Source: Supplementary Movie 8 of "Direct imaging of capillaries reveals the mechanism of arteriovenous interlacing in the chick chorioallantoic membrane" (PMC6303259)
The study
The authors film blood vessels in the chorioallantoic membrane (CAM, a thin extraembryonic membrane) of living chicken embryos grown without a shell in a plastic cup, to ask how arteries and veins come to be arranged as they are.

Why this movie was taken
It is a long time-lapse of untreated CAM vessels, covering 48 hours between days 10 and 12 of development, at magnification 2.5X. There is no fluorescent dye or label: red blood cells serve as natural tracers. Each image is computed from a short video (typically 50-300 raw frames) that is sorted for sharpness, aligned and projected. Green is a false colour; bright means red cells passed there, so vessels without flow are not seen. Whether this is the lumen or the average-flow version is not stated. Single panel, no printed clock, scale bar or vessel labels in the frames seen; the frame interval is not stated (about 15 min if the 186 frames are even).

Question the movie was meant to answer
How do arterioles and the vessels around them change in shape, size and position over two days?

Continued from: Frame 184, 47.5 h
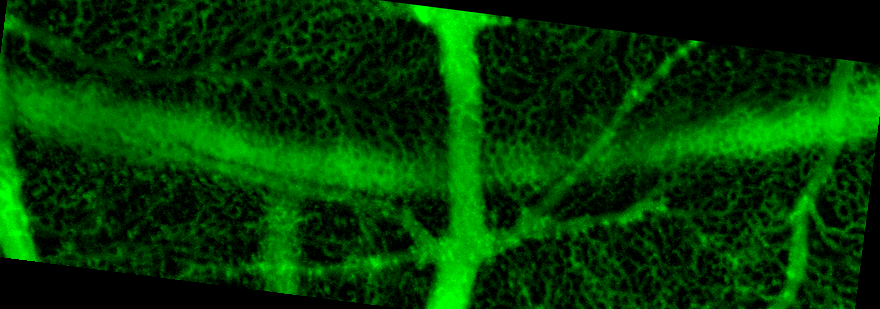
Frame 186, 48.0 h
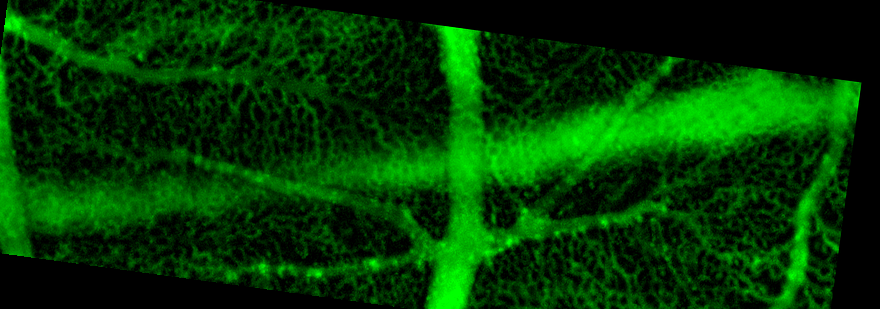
The broad vessel beneath the bed belongs to a separate, moving layer. By 47.7 h it has swung to a different slant and its downward side branch is gone from view, while the twig, its branches and the capillary honeycomb hold their places. A CAM vessel could not re-route that fast, so the embryo or another membrane has probably shifted underneath.

With the cover moved, the twig's upper branch facing the slender vessel reappears as a continuous vessel, confirming that it was masked and not lost. Its beads look softer than before, but the deep band blurs this stretch, so it need not have changed. The upper branch facing the opposing vessel still shows as a streak across the deep band, so it too remains perfused.

The slender vessel's side branch is also clearer, and fades into the mesh before reaching the twig. By 48.0 h some capillaries there lie across the gap toward the twig's branch, as an exchange bed between interlaced vessels would. The movie ends with alternating trees shaped mainly from existing capillaries, but without flow direction their arterial or venous identity remains unproven.

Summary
In the chick chorioallantoic membrane, arterial and venous trees exchange blood through a flat capillary honeycomb, traced here by red cells. During the first 8 h the large vessels kept their layout while the bed already spread, and short twigs linked the side branch to the honeycomb. From 12 to 14.5 h the nearer twig formed a Y along existing mesh paths. By 17.4 h a channel from the opposite side reached between the twigs, with slanting capillaries joining it. By about 30 h the nearer twig had long flank branches, though observation time was probably lost just before. From 39 to 42 h one of these became a narrow, smooth tube in its inner part, stepping to a flat, lacy outer part. This fits the detachment of arterioles from the ectoderm that the authors describe in this movie. The slender vessel, which arises from the crossing vessel and passes the side branch without a visible junction, had a smooth side branch by 34.5 h. By 48.0 h separate trees alternated across the mesh. Abrupt dark stretches in the large vessels were probably processing faults, and a broad band late on belonged to a moving deeper layer.

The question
The movie answers this partly. Small vessels widen, branch and smooth within a perfused mesh: compare the twigs at 7.8 h, the Y and opposing channel at 17.4 h, the basal feeders at 26.7 h and the stepped flank branch at 41.8 h. Paths grew along existing capillaries, as in coalescent angiogenesis [PMC8669669], but a sprout without flow would be invisible. Magnification stayed constant, so growth is real: the slender vessel and nearer twig end more than twice as far apart as at 7.8 h, while their calibres rise about 1.8-fold. The twig's stem stops widening after about 33 h although the bed keeps spreading. The twig's tree behaves as the authors' arterioles do, so it is probably arterial, but flow direction is not shown.

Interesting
The honeycomb is at least as fine late in the movie as at 8 to 11 h, with slightly more tissue islands per area, although the vessels bounding it moved far apart. The membrane must have added many capillary loops. Intussusception is the leading candidate, as it is reported to predominate at days 8 to 12 [PMC4821564]. Fairly sure of the addition, not of its mechanism. Test by following single islands and labelling dividing endothelium.

Of the twig's four flank branches only the upper one facing the opposing vessel smoothed clearly; the others kept regular beads. Beside its smooth part the capillaries thinned out. It may have detached first, with beads marking side capillaries still attached to the sheet. The step is clear, its meaning a good guess. Test with depth-resolved imaging, and by clamping a feeder to see whether flow is needed.

The slender vessel repeatedly seems to cross the side branch, while the twig opens into that branch through a flared mouth. If they are of opposite type, something may prevent large shunts, such as depth or arteriovenous identity signals. A crossing is likely, the mechanism unknown. Test with depth-resolved imaging, flow direction and ephrinB2/EphB4 staining.

